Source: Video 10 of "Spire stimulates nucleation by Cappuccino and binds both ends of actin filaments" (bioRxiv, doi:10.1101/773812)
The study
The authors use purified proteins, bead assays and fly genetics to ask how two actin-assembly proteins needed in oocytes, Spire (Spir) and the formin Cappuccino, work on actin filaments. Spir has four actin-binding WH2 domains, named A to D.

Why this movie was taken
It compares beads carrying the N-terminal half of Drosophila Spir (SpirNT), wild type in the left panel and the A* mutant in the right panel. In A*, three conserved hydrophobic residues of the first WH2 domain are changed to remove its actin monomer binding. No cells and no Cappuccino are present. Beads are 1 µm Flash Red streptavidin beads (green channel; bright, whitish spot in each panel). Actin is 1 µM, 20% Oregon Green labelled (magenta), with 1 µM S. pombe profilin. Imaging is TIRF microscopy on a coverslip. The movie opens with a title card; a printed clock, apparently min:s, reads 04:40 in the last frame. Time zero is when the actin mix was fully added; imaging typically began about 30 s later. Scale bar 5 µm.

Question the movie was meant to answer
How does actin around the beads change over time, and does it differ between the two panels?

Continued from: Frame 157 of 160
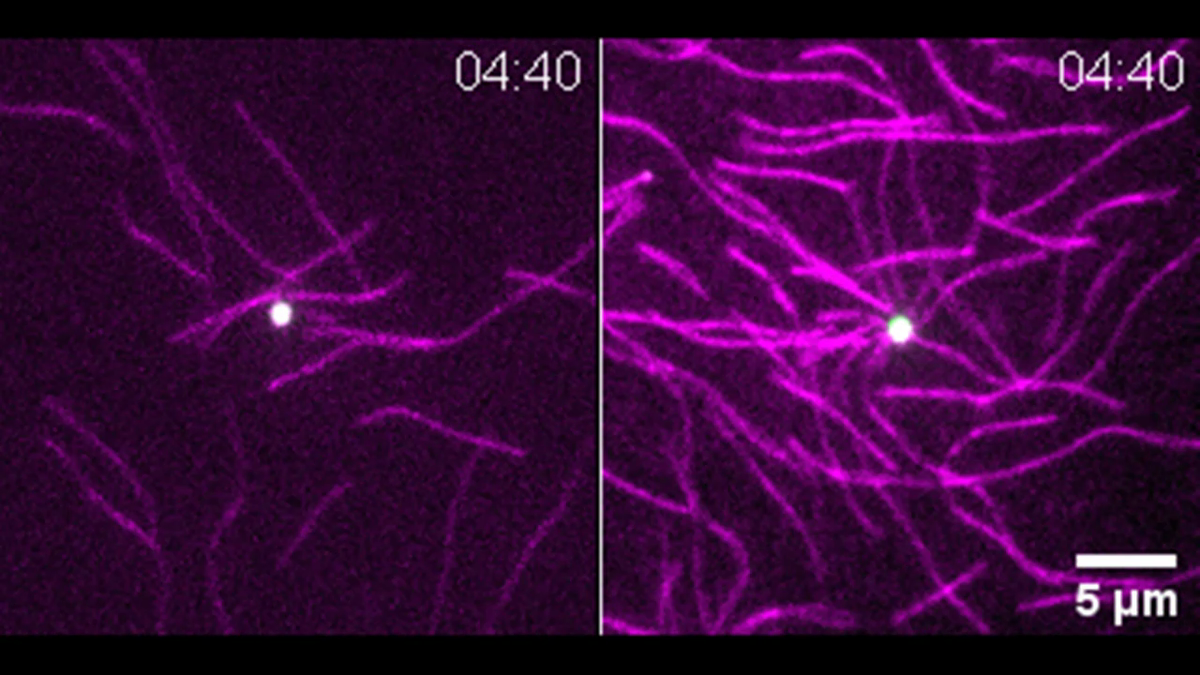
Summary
SpirNT held on a bead gathers actin monomers into seeds while profilin suppresses spontaneous nucleation, and monomers then extend free ends, mainly barbed ones. Filaments were already present at 00:00, so the first seeding was missed. The A* bead showed a faint tuft that became a crowded star of 2-3.5 µm filaments by 00:55. About ten arms crossed 3 µm from the bead by 01:10 and the number then stayed level, so seeding was mostly early. Its arms reached about 6-7 µm by 02:20, and several 9-10 µm by about 03:10, with inner ends at the bead. This fits pointed-end tethering with free barbed ends outside, although polarity was unmarked. Filaments lengthened at about 0.05-0.07 µm/s, on and off the beads, faster than the usual 0.03 µm/s.

The wild-type bead carried one long filament and few others. A short filament grew out from it between 01:50 and 02:35, so it probably nucleates occasionally. From about 01:55 filaments approached, touched, slid and left. The long filament lifted off at 02:40, returned by 02:45, was off again at 03:10 and back at 03:15, and ended 1.5 µm away at 04:40. After about 03:15, 5 s changes at both beads were mostly bending, regrouping and movement through the TIRF layer, because growth adds only about 0.3 µm per interval.

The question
The movie answers partly. It clearly shows a difference between these two beads: A* starts many radial filaments that lengthen (frames 67, 87 and 101), and a hub persists to frame 157. Wild type has few filaments, with reversible contacts (frames 109, 121, 125 and 157). Monomer binding by domain A is therefore dispensable for filament formation at the bead. Sparse nucleation by wild type is probably typical: in a companion movie of the study under the same conditions, another wild-type bead grows one filament, held at one end and released after about three minutes. Without profilin, wild-type beads form dense stars, so they can nucleate well, and A* seems to escape much of profilin's suppression.

The movie does not show why they differ. Wild-type domain A may bind barbed ends and restrain new seeds, as human Spire caps barbed ends and blocks growth from profilin-actin (PMC3934834), but polarity is unmarked, Spir loading is unknown, and there is one bead of each. It also does not show that A* holds filaments longer: individual arms cannot be followed, and the study's own dwell times were similar for both. Late crowding prevents reliable counts of attached, released or captured filaments.

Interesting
1. Wild-type SpirNT may recapture filaments. The long filament left and returned at 02:40-02:45 and again at 03:10-03:15. This could mean weak side or end binding, or only crowding near the surface. Confidence is moderate for renewed contact, low for specific binding. Polarity-marked preformed filaments without monomers, with bare beads as controls, would test it.

2. The A* field holds many more unattached filaments by 03:45-04:40. The bead population may seed and release filaments, so its hold may be incomplete. Confidence is low, because no release was followed and outside beads or filament density could explain it. Faster imaging of sparse, equally loaded beads, plus supernatant filament counts, would test it.

3. Filaments probably anneal. In the A* field, a short filament held at a surface spot was joined by a passing one at about 01:05, and the 6-7 µm product swung as one until 01:45. Confidence is moderate, since close overlap could look alike. Mixing filaments of two colours would test it.

4. A* arms repeatedly pair into thick cables and reopen within 5-10 s (03:50-03:55, 04:00-04:05). Crowding without stable crosslinking is the likely cause. Confidence is moderate. Varying any crowding agent and the Spir density would test it, with formin-anchored filaments as a comparison.

